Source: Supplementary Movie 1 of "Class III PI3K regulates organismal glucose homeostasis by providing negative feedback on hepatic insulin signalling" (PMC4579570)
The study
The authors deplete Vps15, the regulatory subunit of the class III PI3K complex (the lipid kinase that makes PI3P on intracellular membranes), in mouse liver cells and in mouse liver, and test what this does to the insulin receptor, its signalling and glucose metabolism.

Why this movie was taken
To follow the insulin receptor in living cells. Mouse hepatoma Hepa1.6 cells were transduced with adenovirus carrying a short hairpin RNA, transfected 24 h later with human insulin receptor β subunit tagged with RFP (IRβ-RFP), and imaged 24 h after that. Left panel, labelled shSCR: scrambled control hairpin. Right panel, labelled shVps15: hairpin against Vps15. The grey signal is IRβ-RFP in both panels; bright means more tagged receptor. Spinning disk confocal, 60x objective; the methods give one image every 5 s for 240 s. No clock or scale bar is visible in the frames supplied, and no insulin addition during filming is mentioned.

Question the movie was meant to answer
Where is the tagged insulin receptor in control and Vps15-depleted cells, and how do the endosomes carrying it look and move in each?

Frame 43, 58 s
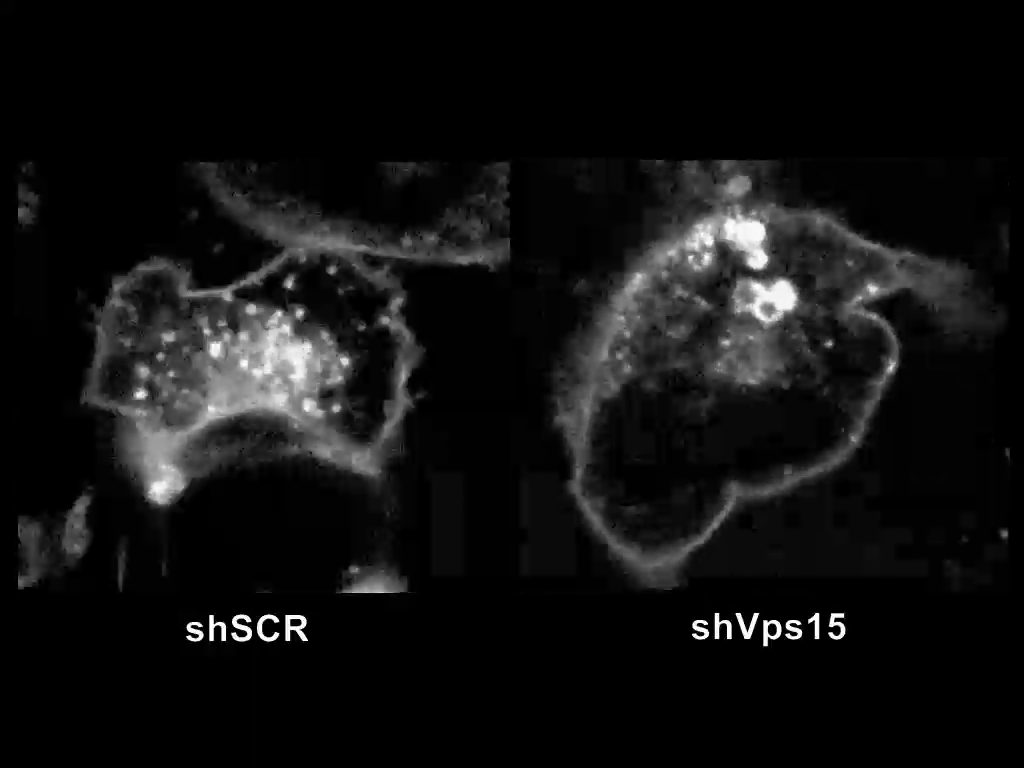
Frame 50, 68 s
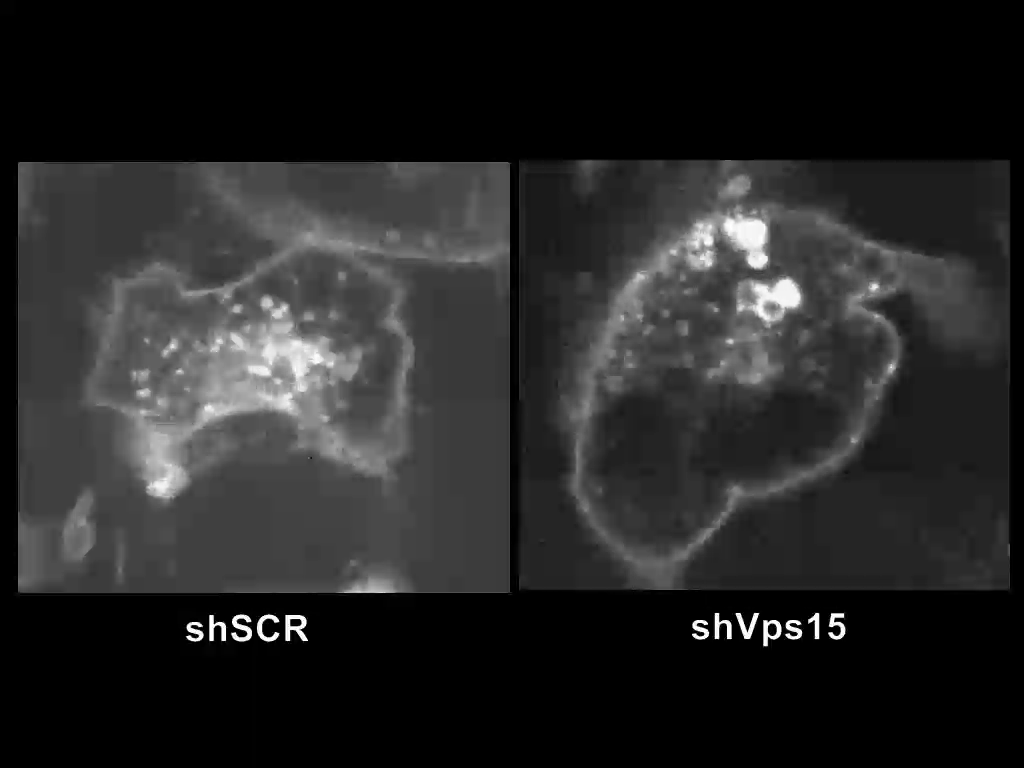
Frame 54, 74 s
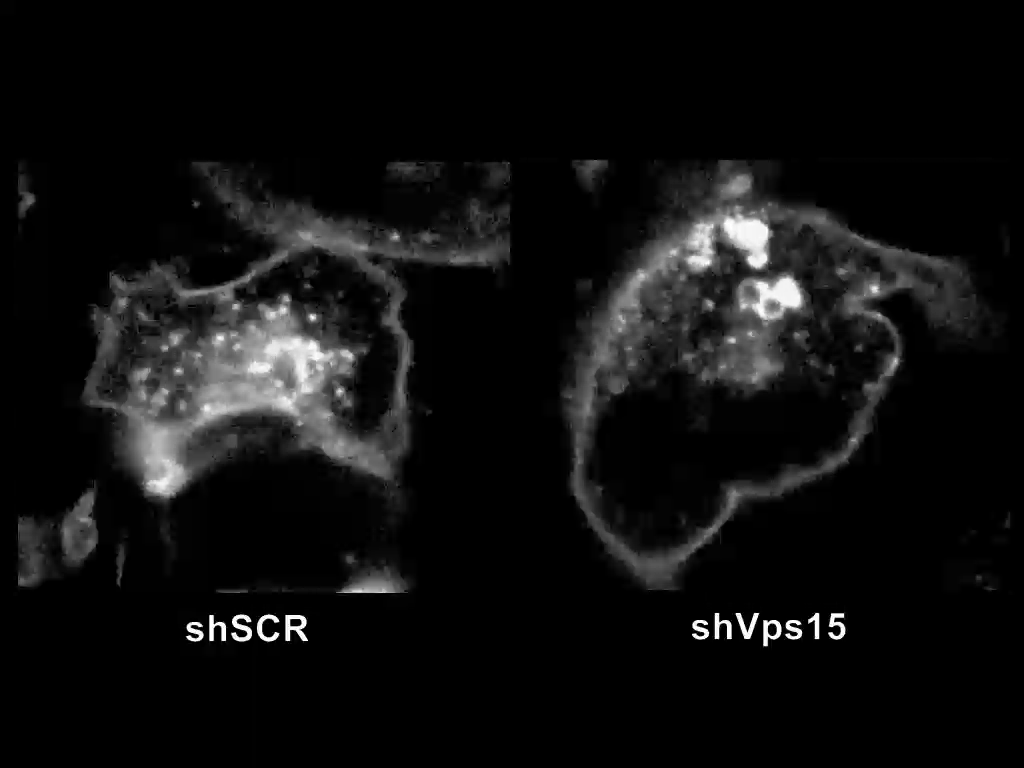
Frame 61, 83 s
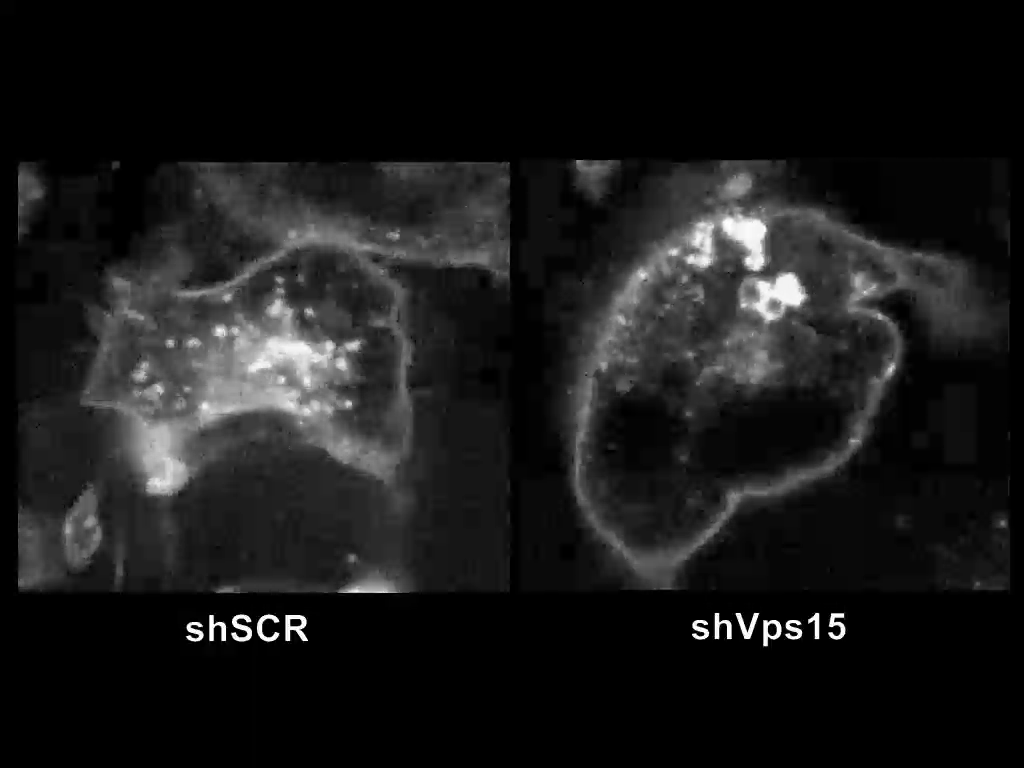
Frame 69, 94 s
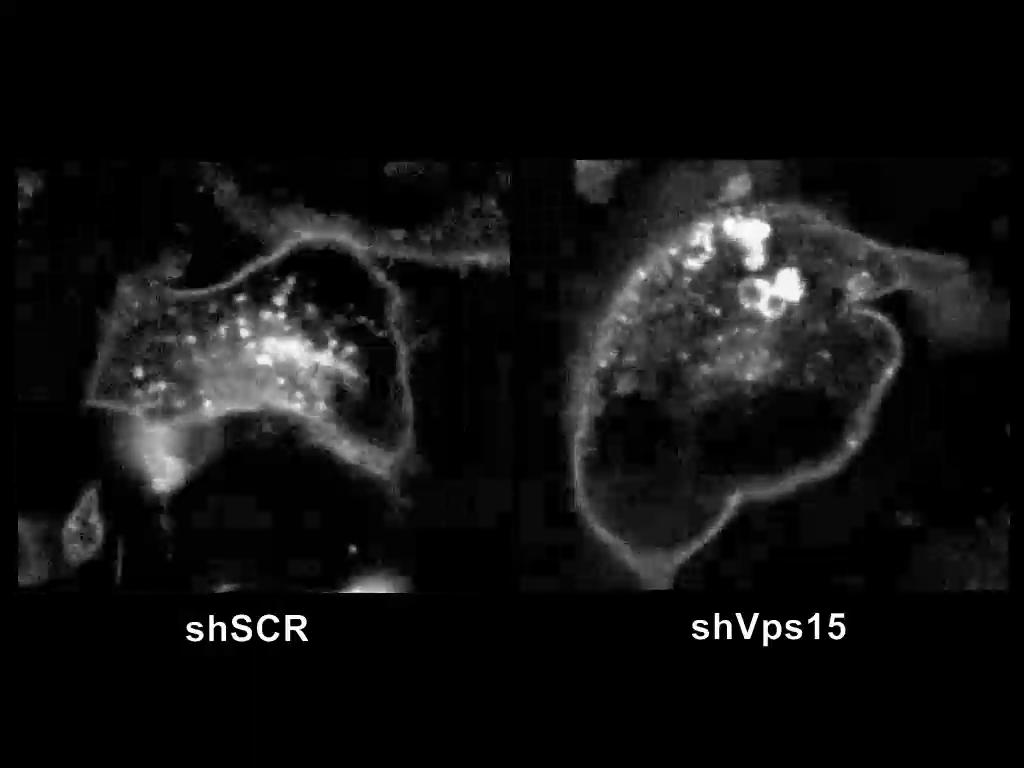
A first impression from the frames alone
A receptor-lined ring inflates on a rod, then starts to shrink after it reaches the cell's lower lobe. Seen: a thin rod thickens to a spindle by 54-58 s, gains a dark centre by about 121 s, and more than triples its dark area between 162 and about 187 s. It touches the lower lobe at about 187-193 s, then shrinks to a small circle on a short neck by 240 s. In the same window (185-191 s) the bright spot at the tip of the lobe spreads into a stripe. The reversal close to the time of contact is the unusual part. Inference: this may be a vesicle swelling on a retraction fibre (migrasome-like, though large relative to the cell) or a tether-borne bleb that empties into the cell once a neck opens. Known from other work: retraction fibres can carry swelling vesicles, and pressure favours flow from a small curved body into a larger one. Alternatives are a bleb connected to the cell throughout, or a fold tilting through focus.

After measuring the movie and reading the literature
A membrane balloon beside a cell swells, shrinks
In one filmed control liver-tumour cell, a thin rod of membrane beside the withdrawing lower lobe swelled into a hollow balloon, grew quickly until it met the lobe, and then shrank by more than half while joined to it by a short neck.

This is one event in one control cell. No z-stack, lumen marker or second movie exists, so cause and lumen continuity are untested, and the search for a visible link to the cell before contact was negative.

What is seen: a lobe at the cell's lower left withdraws. A short rod beside it, present from the start and in Fig. 2a, becomes at 47-58 s a spindle tapering toward the cell, with bright internal structure, then a clean hollow oval by 178 s. Mid-wall area rises slowly, then doubles from 1580 to 3355 px2 between 162 and 187 s, and falls to 1377 px2 by 240 s. An independent dark-lumen measure rises 2.6-3.4-fold and falls about 59%; the turn is at 189 s. The wall gets sharper as the ring shrinks, so loss of focus is an unlikely cause.

What counts against a neat story: the gap to the lobe is dark at 162 s but partly filled by 172-183 s, so contact may precede the reversal by up to about 15 s, and blur from the lobe blurs the timing. In the clearest dark frames from 94 to 162 s there is no visible link, though other thin fibres nearby are visible. The bright spot does not change to a stripe at contact; its elongation peaks earlier. Two comparator outgrowths whose withdrawal was filmed, one in each cell, withdrew with no contact, so contact is not needed for such a reversal.

What is inferred: estimated surface doubles and halves while relative wall brightness changes only about 15% (approximate because display gain jumps). That favours membrane being supplied, removed or unfolded over stretching of a sealed skin. I favour a bleb-like swelling on a retraction fibre or tail remnant that fills and drains through a neck, at about 50%; a separate swelling joined on contact is about 22%.

The paper passages found use this film for endosome tracking only, and Figs 1-2, Supplementary Fig. 1 and the supplement text searched show nothing of it. The nearest paper opened, PMC9950420, already shows fibre swellings that grow and shrink back. What is left as new is one reversal that fell near contact with the lobe. I score it as a new case of a known kind. Fast z-stacks with a cytosolic marker, and photoactivation before and after contact, would decide.

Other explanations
1) Separate or unlinked swelling that joins the lobe on contact and then empties (first reader's version), about 22%. For: dark gap until 162 s, gap filled by 172-187 s, turn at 189 s, neck afterwards. Against: surface doubles before the turn without clear dilution of wall signal, though internal folds seen at 60-150 s could supply some; growth may continue about 15 s after the gap first fills; 2 of 2 comparators withdrew without contact; n=1.
2) Hollow object or fold moving or tilting through the focal plane, about 13%. For: single plane, blurred lobe, early shape change. Against: wall sharpens as area falls and every late frame is a closed smooth oval. Not excluded for the slow early phase.
3) Outgrowth of the neighbouring cell at the left edge, about 8%. For: the rod first lies between the left patch and the lobe, and the link to the lobe is absent early. Against: taper, growth direction and final neck point to the control cell.
4) Bona fide migrasome, about 6%. For: grows on a fibre. Against: no tetraspanin marker; long axis about 22% of the cell's width, large beside the 0.5-3 um quoted for migrasomes in PMC11906356.
5) Compression or display artefact, under 1%: offsets jump but geometry is smooth over about 25 distinct images.

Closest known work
NEAREST, opened: PMC9950420. Swellings form on retraction fibres; one population grows and then shrinks back; in model tubes without TSPAN4 they vanish in about 29 s (HEK293T) and 73 s (NRK). Same: fibre swelling, growth then shrinkage, similar timescale. Left as new: only that, in one event, reversal fell near contact with the lobe and a neck was present afterwards; also the label and cell type.
PMC7617726, opened: review; premigrasomes change shape or shrink back, and raised intracellular pressure promotes swellings.
PMC11906356, opened: blebbisomes form when a retracting cell leaves an attached part on a nanotube that is then severed; passages read describe release, not drainage back.
PMC6391022, opened: blebs fill by cytoplasmic inflow at constant cell volume; on the cell body, not a fibre.
PMC4632591, opened: bleb retraction model, small necks, about 1 min cycle, membrane growth keeps stretch below 4%.
PMC10165398, opened: rounding cells leave retraction fibres; no such balloon in passages read.

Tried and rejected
Whole-object fluorescence and thresholded cell area: unusable, background offset jumps. Radial contour before 110 s: fails on the filled spindle. Spot-to-stripe: negative. Pre-contact link by frame averaging: taper and haze only; by gap profiles: dark in the clearest frames from 94 to 162 s; grey-background frames give false filling and were ignored. Thresholded sizes of comparator outgrowths: corrupted by the same offsets, so they are judged by eye. Absolute size: not given, bar length not found. Searches for recapture or draining of fibre vesicles and for insulin receptor on such structures: no match in titles and openings shown.

